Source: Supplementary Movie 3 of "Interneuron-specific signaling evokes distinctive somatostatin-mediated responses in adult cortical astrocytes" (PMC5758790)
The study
The authors use light to activate one of two classes of inhibitory interneuron, parvalbumin or somatostatin (SST) cells, in mouse somatosensory cortex, and image calcium in nearby astrocytes, in living mice and in brain slices.

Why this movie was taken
It tests the role of somatostatin receptors. It shows layer 2/3 astrocytes in a brain slice from a mouse with channelrhodopsin-2 in SST interneurons and the calcium sensor GCaMP6f (brighter when calcium rises) in sparse astrocytes. The receptor antagonist CYN 154806 is present during the stimulations. Three recordings are stacked: top, basal (Bsl); middle, after 10 light pulses (Stim 10); bottom, after 30 (Stim 30). Pulses are 473 nm, 150 ms, at 1 Hz. The colours, dark blue through green and yellow to white, appear to be an intensity scale, but this is not stated. Each recording lasts 107 s, acquired at 3.65 Hz and played at 30 frames per second. No clock is seen in the frames checked. The description gives a 10 µm scale bar.

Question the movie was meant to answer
With somatostatin receptors blocked, how does astrocyte calcium activity compare between the three conditions, and where in the cells does any change occur?

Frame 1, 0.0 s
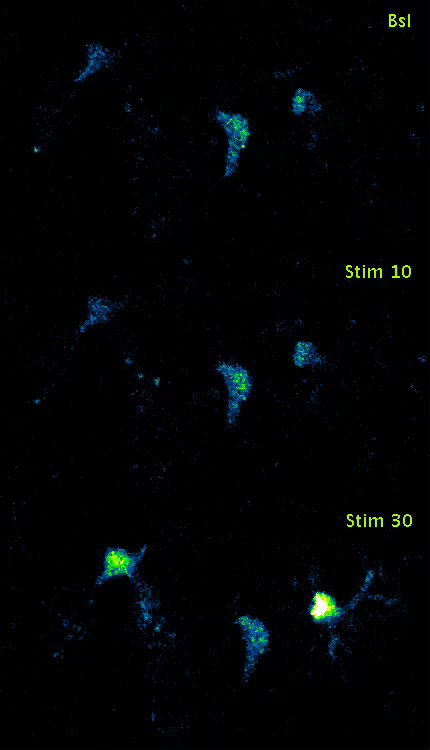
These are layer 2/3 astrocytes, each with a soma, branching proximal processes and very fine distal processes that contact synapses. When SST interneurons fire, they release GABA and can also release the peptide somatostatin. In visual cortex slices, the astrocyte calcium response to SST cell firing needs GABA-B receptors and the IP3 receptor IP3R2, and somatostatin contributes to it (PMC9102536). The route from GABA-B receptors to IP3 is less settled: in prefrontal astrocytes it depends on phospholipase C but not on Gi/o signalling (PMC12257579). Here channelrhodopsin drives only the SST cells, while CYN 154806 blocks somatostatin receptors (mainly the SST2 subtype), so any evoked response that survives should rely on GABA or another signal.

At the start, the same three cell bodies are near resting calcium in the basal and 10-pulse recordings: GCaMP6f is dim in the somata and the processes are almost invisible apart from tiny specks. In the 30-pulse recording, two astrocytes already have raised calcium. One soma is near the top of the intensity range with its branches lit, and another is moderately raised with a faint process below it, while the crescent-shaped cell between them stays near its basal level. That selectivity argues against a general brightness change, although a slight shift in the field could alter which branches are in focus. One frame cannot separate a response to the pulses from spontaneous activity.

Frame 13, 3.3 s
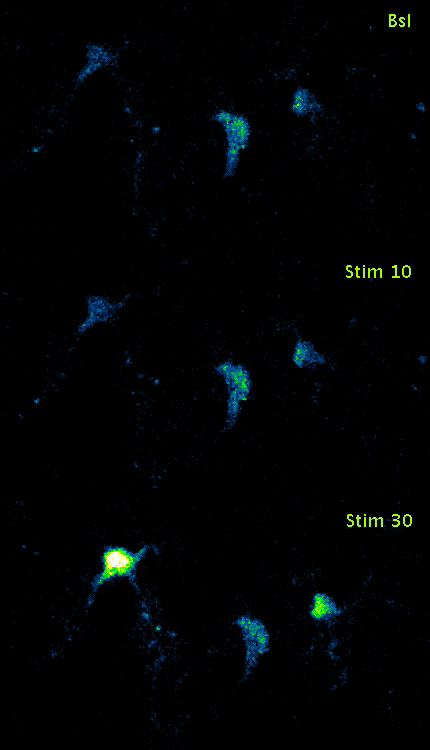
The two active astrocytes in the 30-pulse recording are in opposite phases of their calcium transients, so each cell is running its own release and recovery cycle. In the first, soma calcium climbs from moderate to near the top of the range over about 2 s, then levels off, and the stubby process bases brighten with it. The near part of its long lower process was already lit at the start and loses about half its signal as the soma rises. This fits activity passing from process to soma, though the onset was not seen. The second soma declines steadily and its branches dim almost to nothing, probably as SERCA pumps and plasma-membrane extrusion clear the calcium; thin branches, with more membrane per volume, would clear sooner.

The crescent-shaped cell stays flat, as do all three cells in the basal and 10-pulse recordings. The opposite trends rule out a shared brightness or focus change as the cause, but do not show whether the pulses or spontaneous activity started these transients.

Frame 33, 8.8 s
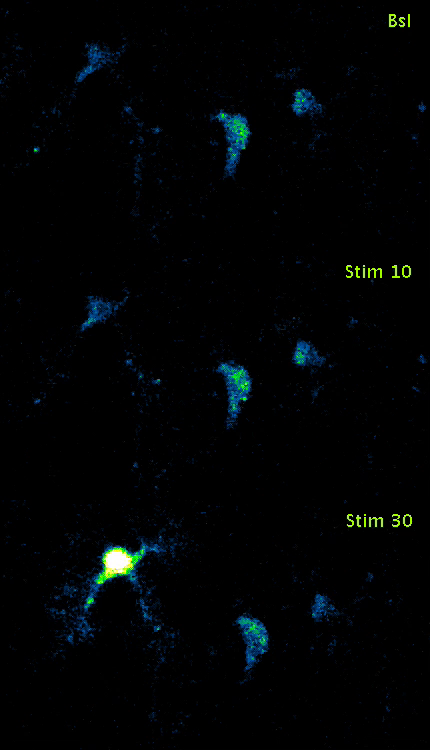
The first astrocyte in the 30-pulse recording launches a second calcium rise before fully recovering from the first. Its soma sags slightly until about 5 to 6 s, then climbs until most of it is at the top of the scale, where further rises would be hidden. Fine processes around the upper branch begin to glow by about 5 to 6 s and those around the lower-left branch soon after, before the soma's strongest rise; that branch then brightens outward. This favours activity building in processes and recruiting the soma, probably through IP3 receptors amplified by calcium itself, although spread back outward may overlap. The distal part of the long lower process dims meanwhile, so the branches do not act in unison.

The second astrocyte's soma falls to the level of the other two recordings by about 6 s and then drifts slightly lower, so that rise is fully cleared. The crescent-shaped cell remains flat. In the basal recording, a stretch of the first cell's long process glows from about 3.6 to 8.2 s while its soma stays dim. This cell can therefore produce local process events without light pulses. The renewed somatic rise in the 30-pulse recording occurs with somatostatin receptors blocked, but a spontaneous oscillation remains possible.

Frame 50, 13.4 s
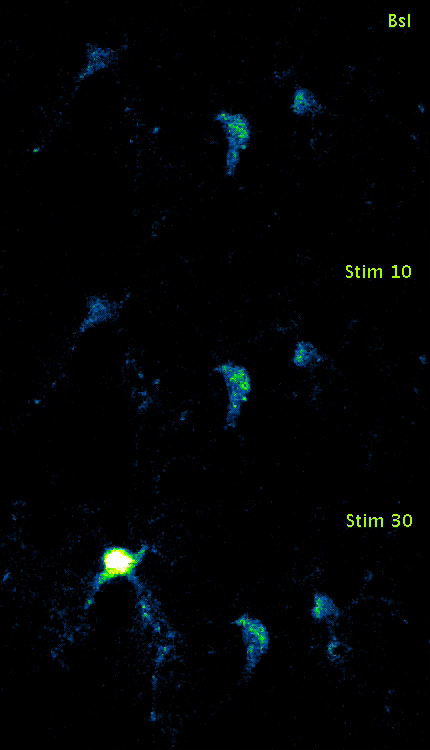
In the 30-pulse recording, the first astrocyte's calcium activity moves between branches while its soma stays at the top of the scale. Fine processes around the upper branch fade by about 10 to 11 s and the lower-left branch dims soon after. Meanwhile the long lower process lights from its proximal part outward, reaching its far end by about 13 s. This order suggests regenerative calcium release travelling along the branch away from the soma, so this cell now shows outward spread as well as process-led activity.

The second astrocyte, back at baseline since 6 s, starts a new rise: the process below it brightens from about 11 to 12 s, and its soma follows by 12.6 to 13.4 s. That supports process-to-soma recruitment. The crescent-shaped cell stays near its basal level.

Basal cells remain flat. With 10 pulses, specks in the first cell's lower process become slightly denser from about 12.6 s while its soma stays dim, possibly a weak local microdomain event.

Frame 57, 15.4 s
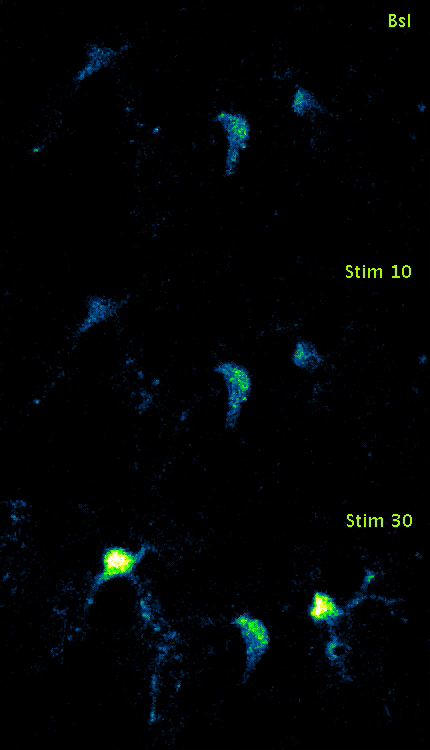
The second astrocyte in the 30-pulse recording turns its process activity into a full somatic calcium transient. Its soma climbs slowly until about 14 s, then steeply, nearing the top of the scale by 15.1 to 15.4 s. That acceleration fits calcium-induced opening of IP3 receptors once a threshold is passed. The lower process, lit beforehand, keeps brightening by roughly half again and still leads the soma by 1 to 2 s, while the upper branch and its side branch, only faint at 13.4 s, strengthen alongside the soma. Process-led recruitment therefore probably gives way to cell-wide release. The lower process curls around a dark, unlabelled core; it may be an endfoot on a capillary, though no vessel marker shows this.

The first astrocyte's soma is now recovering, its saturated core shrinking, yet its long lower process stays active to the far end, so soma and branch clear calcium on separate schedules. The crescent-shaped cell, flat until now, rises modestly from about 14.3 s, with faint specks appearing beside its upper tip. Its delay could reflect weaker drive, or coupling to its neighbours.

Basal cells stay flat. With 10 pulses, the cluster in the first cell's lower process peaks near 14 s and is fading by 15.4 s without recruiting a soma, so that local event remained confined.

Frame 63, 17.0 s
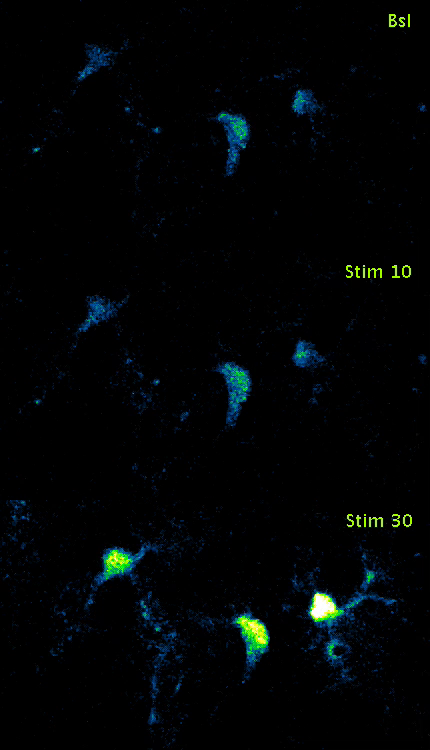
The crescent-shaped cell in the 30-pulse recording now joins in fully, so all three cells have raised calcium despite the somatostatin receptor block. Its modest rise steepens after about 16 s, and by 17.0 s much of its upper body is near the top of the scale while the tapering tail lags. The fine sideways process at its upper tip rose first, reaching half of its brightness by about 15 s, 1 to 2 s before the body did. That lead supports process-led recruitment here too, although the process is faint. The body's steepening follows the second astrocyte's surge, which would fit IP3 passing through gap junctions or released ATP, although independent responses with different delays, or one drive reaching all their processes, would look similar.

The second astrocyte's soma reaches the top of the scale by about 16.2 s, hiding its true peak. Fine processes around the soma and lower branch then become more visible, suggesting that release is spreading outward into its fine arbor. The first astrocyte's soma keeps recovering, its saturated core gone, while its long process fades only partly. A separate patch of fine processes at the far edge of the field has also lit, probably part of another astrocyte.

Somata in the basal and 10-pulse recordings remain flat.

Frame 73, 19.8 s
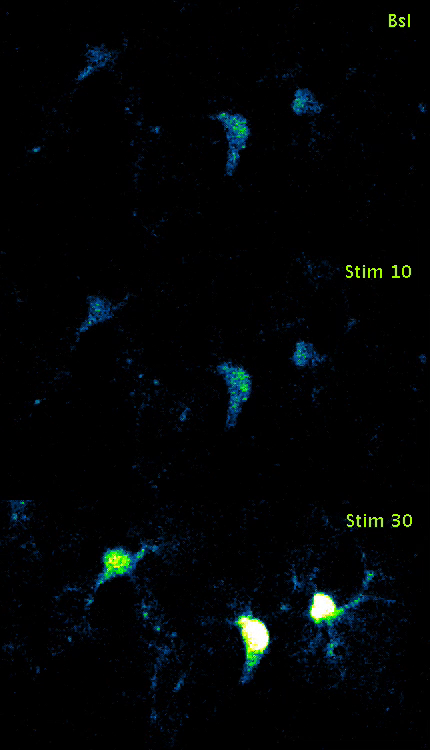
The crescent-shaped astrocyte's transient strengthens in its cell body: most of the upper body is at the top of the scale by about 18.4 to 18.9 s, and the saturated core is still spreading at 19.8 s, though more slowly. The tapering tail brightens later and stays lower, so calcium release is strongest in the body and probably spreads into the tail, though its fine arbor remains almost unlit.

The second astrocyte redistributes its activity. Its soma stays at the top of the scale while the upper branch, side branch and curled lower process dim, and fine processes around and below the soma fill in. Thick branches therefore appear to be recovering as release reaches the finer arbor.

The first astrocyte's soma stops declining by about 18.4 s. Fine processes around its upper branch brighten from about 17 to 18 s, while the soma is still falling, and the lower-left branch follows by 19.2 to 19.8 s; its long process fades distally. Similar process activity preceded its earlier somatic rise, so another cycle may be starting.

Basal cells stay flat. With 10 pulses, a small isolated cluster beside the crescent-shaped cell flares from about 17 s and is near its brightest at 19.8 s, with no somatic response, probably a local microdomain event.

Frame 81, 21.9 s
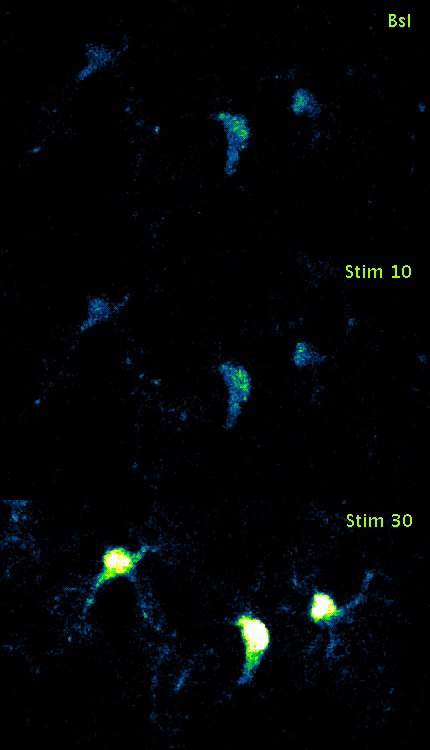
The first astrocyte in the 30-pulse recording starts a third calcium rise, as its relit fine processes had suggested. Its soma climbs steadily from a moderate level after about 20 s, and its core reaches the top of the scale by 21.7 to 21.9 s. The lower-left branch strengthens with it. Processes have now led the soma in two successive rises, which supports process-to-soma recruitment. The long process does not share the rise evenly: its proximal part stays lit while its distal part remains faint. Repeated release probably reflects IP3 receptors and the endoplasmic reticulum recovering while IP3 stays elevated, although spontaneous cycling is still possible.

The second astrocyte is recovering from its periphery inward. Its branches and fine arbor dim while its saturated soma shrinks only slightly. The crescent-shaped cell's body reaches a first peak at about 20.5 to 21 s, and its tail strengthens further, consistent with spread from the body.

Basal cells stay flat. With 10 pulses, the isolated cluster beside the crescent-shaped cell peaks near 20 s and is fading by 21.9 s, so that event stayed local.

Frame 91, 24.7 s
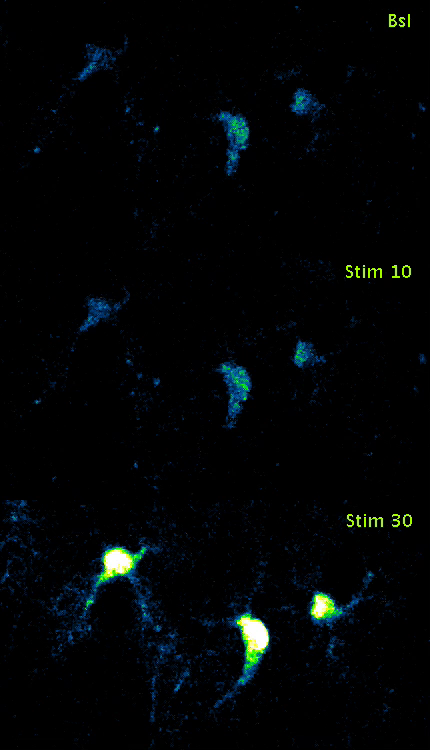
The crescent-shaped astrocyte in the 30-pulse recording starts a new round of release at the thin process beyond its tail. Specks in that process light by about 22 to 23 s, before the gap next to the tail fills, and it is lit along its length by about 24.4 s. Meanwhile the body's saturated core shrinks by roughly a sixth until about 23.8 s and begins to regrow only by 24.7 s, and the tail lags the thin process. This order does not fit simple spread from the earlier body peak; it suggests that the process is a separate initiation site, probably through local IP3 receptor release, with IP3 or calcium from the body possibly priming it. Faint strands also appear beside and above the upper tip.

The first astrocyte's third rise fills most of its soma to the top of the scale by about 23.3 to 23.9 s, then levels off. Its long process starts to relight distally after the soma began rising, repeating the outward order of the previous cycle. The second astrocyte's soma now recovers steadily, its saturated core shrinking well after its branches dimmed, consistent with slower clearance from the larger volume.

Somata in the basal and 10-pulse recordings remain flat, so somatic activity is still confined to the 30-pulse recording, although the somatostatin receptor antagonist is present.

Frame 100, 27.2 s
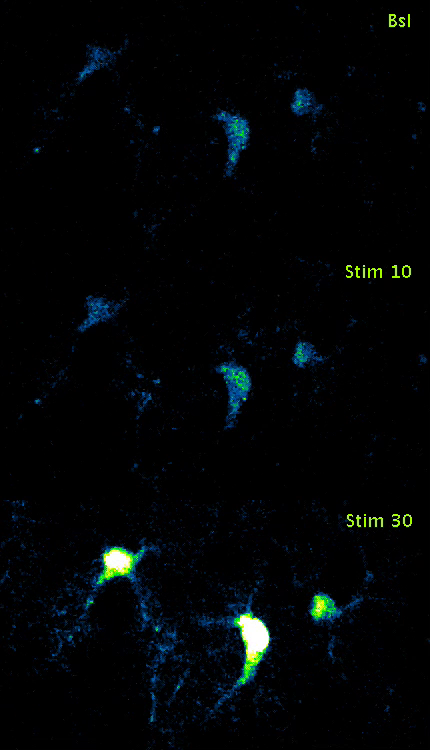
The crescent-shaped astrocyte in the 30-pulse recording fires a second, larger surge while its neighbours recover. Its saturated core grows by more than half from its 23.8 s low and by 27.2 s exceeds its first peak. The process beyond the tail, which lit first, reaches its brightest as the tail brightens strongly and the body follows. Two fine processes at the upper tip, one running up and one sideways, become distinct by about 25.8 to 26.3 s. Release therefore appears to pass from the tail end through the body and out at the tip, the opposite of the first rise, in which the body led the tail.

The second astrocyte's soma loses its saturated core by about 26.3 s and drops to a moderate level, with its upper branch fading only slightly. The first astrocyte's soma starts down from its third peak after about 25.5 s, although its long process stays lit and its distal part is still brightening, again later than the soma.

With 10 pulses, a small cluster of specks appears in the first cell's lower process from about 25.5 s and persists, with faint specks above the crescent-shaped cell by 26.9 s. These are probably local microdomain events, since no soma responds. Basal cells stay flat.

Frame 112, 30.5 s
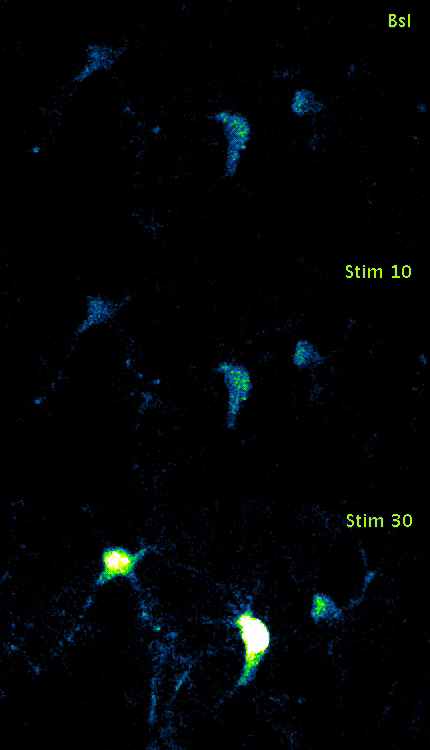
The three astrocytes in the 30-pulse recording pass from release into recovery, but each clears calcium on a different schedule in its soma and branches. The crescent-shaped cell's second surge peaks at about 28.2 s, its largest so far; its body then stays at the top of the scale while the outward spread retreats: the thin process past the tail fades by about 28.8 s, the sideways process weakens, and the tail dims. A tuft of fine processes around the upper tip fills in from about 28.3 s, so release there is still reaching new fine branches. Thin processes probably clear faster, as in the second cell earlier.

The first astrocyte's soma loses its saturated core gradually and its lower-left arbor thins, yet the far end of its long process keeps brightening until about 30 s. The second astrocyte's soma reaches a trough by about 30 s, still well above its level at 9 to 11 s, while its upper branch becomes more distinct from its far end inward, suggesting release that begins in that branch.

With 10 pulses, the specks above the crescent-shaped cell fade and the lower-process cluster peaks near 28 s and then weakens without recruiting a soma, consistent with confined microdomain events. Basal cells stay flat.

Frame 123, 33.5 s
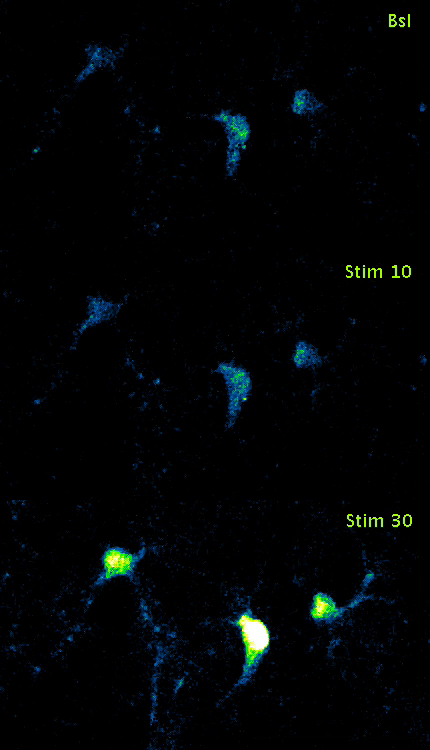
The second astrocyte in the 30-pulse recording begins another calcium rise a few seconds after its soma reached its trough. Its upper branch lights from the far end inward: the tip leads by about 3 s, the part next to the soma follows, and the soma climbs gradually from about 31.6 s, its core nearing the top of the scale by 33.5 s. The side branch strengthens alongside the soma, and the lower process is still only faint. This inward order supports branch-to-soma recruitment. The previous cycle was led by the lower process, so different branches can probably bring this soma to its IP3 receptor threshold.

The other two cells keep clearing calcium. The first astrocyte's soma loses most of its saturated core, and the fine arbor near its long process thins while the process itself stays lit. The crescent-shaped cell's tail dims, its upper tuft retreats and its saturated core shrinks by about a third.

With 10 pulses, the lower-process cluster fades without recruiting a soma. Basal cells stay flat.

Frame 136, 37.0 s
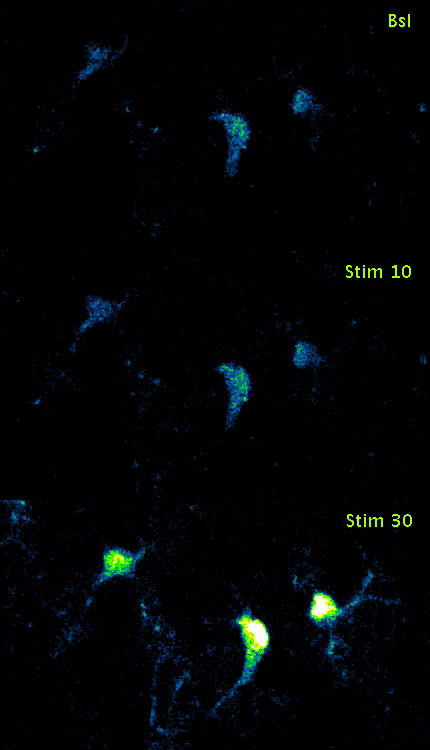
The second astrocyte in the 30-pulse recording carries its new rise through the soma and out into processes that had been quiet. Its saturated core fills most of the soma by about 36.5 s. The lower process strengthens from about 34 to 35 s, its near part before its curled far part, and fine strands on the opposite side appear from about 35.9 s, both after the soma began climbing. The release has therefore crossed the cell, entering from the upper branch and leaving by the lower process. In the previous cycle the lower process lit first; now it follows, so the same branch can probably either lead or receive a release wave.

The crescent-shaped cell's saturated core shrinks, yet the thin process beyond its tail relights, suggesting renewed local release or late spread while the body clears. The first astrocyte's soma keeps declining and its long process finally breaks up into scattered spots proximally, so that branch is now recovering too. The patch of fine processes at the far edge of the field, lit earlier from about 14 to 26 s, relights from about 34.6 s, close in time to the process beyond the crescent-shaped cell's tail. It possibly belongs to another astrocyte.

Basal and 10-pulse cells stay flat.

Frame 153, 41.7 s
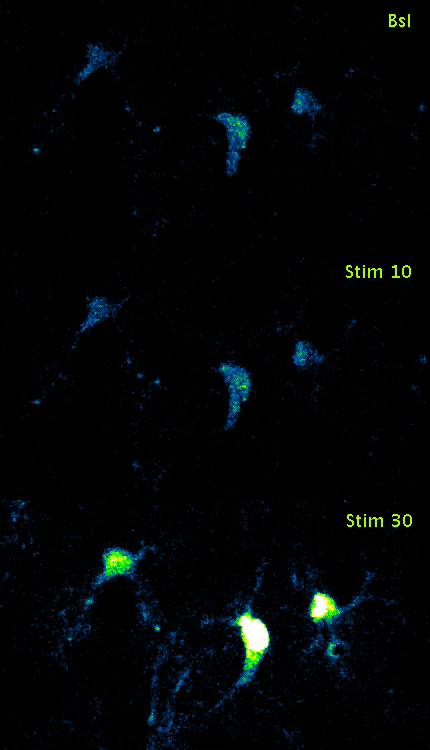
The crescent-shaped astrocyte in the 30-pulse recording launches a third calcium surge before the second has cleared, and this one runs through the cell from tail to tip. The process beyond the tail was already lit at 37.0 s. The tail brightens by about 37 to 39 s, the saturated core then expands to fill most of the body by 41.7 s, and fine processes at the upper tip light last, the sideways one from about 39.5 s and the upward one by 41.7 s. The relit process I called renewed release or late spread now looks like the lead-in. The second surge also followed activity beyond the tail, whereas the first rise spread from body to tail, so this cell too can probably carry release either way.

The second astrocyte repeats its earlier redistribution: its upper branch dims while the curled lower process and fine arbor strengthen, and its core shrinks only slightly. The first astrocyte's soma levels off at a moderate level and begins to climb after about 40 s, as fine processes around its lower-left branch relight, which preceded its earlier rises.

The distant patch peaks near 38 s and fades. Basal and 10-pulse cells stay flat.

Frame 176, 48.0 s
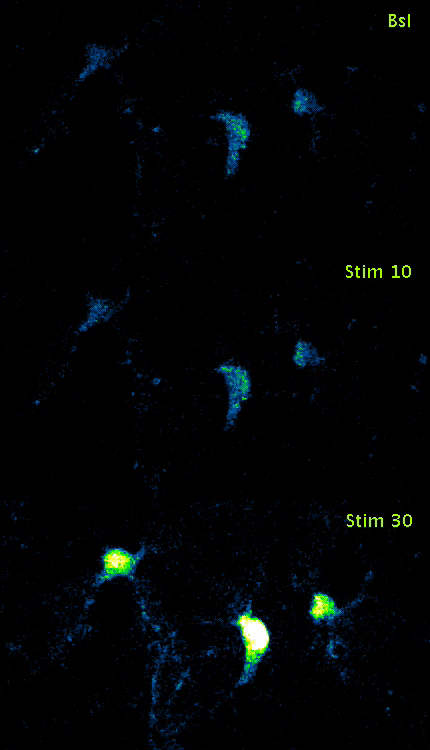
The first astrocyte in the 30-pulse recording enters a fourth calcium rise, again following relit fine processes around its lower-left branch. This one is slower and so far weaker: the soma climbs gradually over about 8 s, and by 48.0 s only scattered points in its core near the top of the scale, whereas earlier rises filled much of the soma. Falling IP3, partly depleted endoplasmic reticulum stores or IP3 receptors still recovering could each explain this. The long process stays patchily lit without a clear outward wave.

The crescent-shaped cell's third surge peaks by about 43 s, when its upward process is most distinct. That process, the sideways one and the thin process beyond the tail then fade while the body stays saturated, repeating its earlier periphery-first recovery. The second astrocyte's soma loses its saturated core by about 48 to 49 s, after its curled lower process began dimming.

Basal and 10-pulse cells stay flat, so cycling persists only in the 30-pulse recording despite the receptor block.

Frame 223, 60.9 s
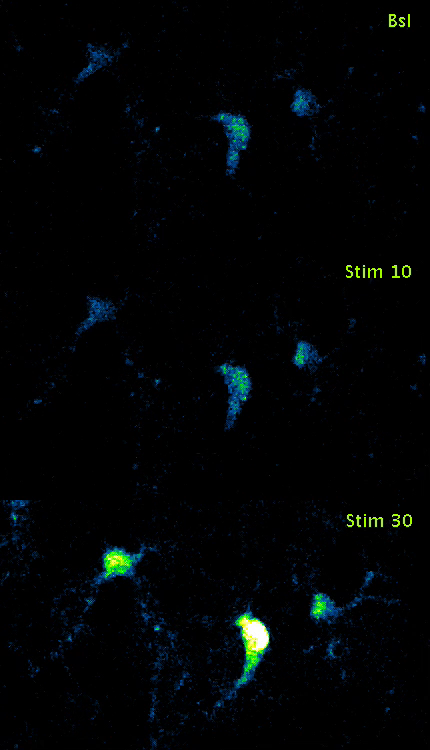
The crescent-shaped astrocyte in the 30-pulse recording begins a fourth calcium surge from its tail end. Its saturated core shrinks by about two fifths until about 56 to 58 s; then the tail and the process beyond it brighten together by 58 to 60.9 s and the core starts to regrow by 60.9 s, while the upper-tip processes stay faint. Similar tail-end activity preceded its second and third surges, so this branch is probably a recurring release site.

The first astrocyte's fourth rise never regains its earlier strength. Its soma holds a plateau from about 48 s, sags slowly, and falls faster after about 59 s; its long process briefly forms a more continuous lit path and then fades distally. Weaker, slower cycles fit falling IP3 or incomplete store refilling. The second astrocyte's soma drops by about 56 s to a level like its 30 s trough, but its upper branch strengthens by 58.7 to 60.9 s, possibly leading in another rise, as it did near 33 s.

The distant patch of fine processes lights again by 58.7 s, within about 2 s of the second cell's upper branch and the crescent-shaped cell's tail end. Such timing in separate places could reflect a shared input. Basal and 10-pulse cells stay flat.

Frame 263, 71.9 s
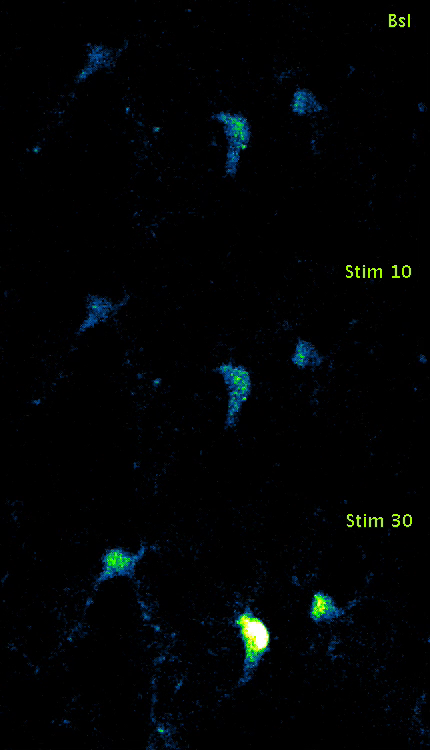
The crescent-shaped astrocyte in the 30-pulse recording completes the fourth calcium surge its tail had suggested. Its saturated core nearly doubles from its low near 57.8 s, peaking at about 65 s close to its previous size, and the upward process at its tip lights by about 62 to 65 s, while the process beyond the tail fades. Tail-end activity has now preceded three surges, supporting tail-to-tip spread. After about 68 s the tip processes and tail dim and the core shrinks, again periphery first.

The second astrocyte's upper branch stays lit until about 68 s without promptly recruiting the soma, which starts a clear but modest rise only after about 69 s, as that branch fades. Branch activity is therefore not a reliable trigger here; the soma may be less excitable after repeated release.

The first astrocyte shows the same separation. Fine processes around its upper branch brighten at about 64 to 68 s, nearly as strongly as before its third rise, yet its soma keeps declining. A small spot also lights at the far end of its long process by 71.9 s, probably a local microdomain event. The distant patch fades. Basal and 10-pulse cells stay flat.

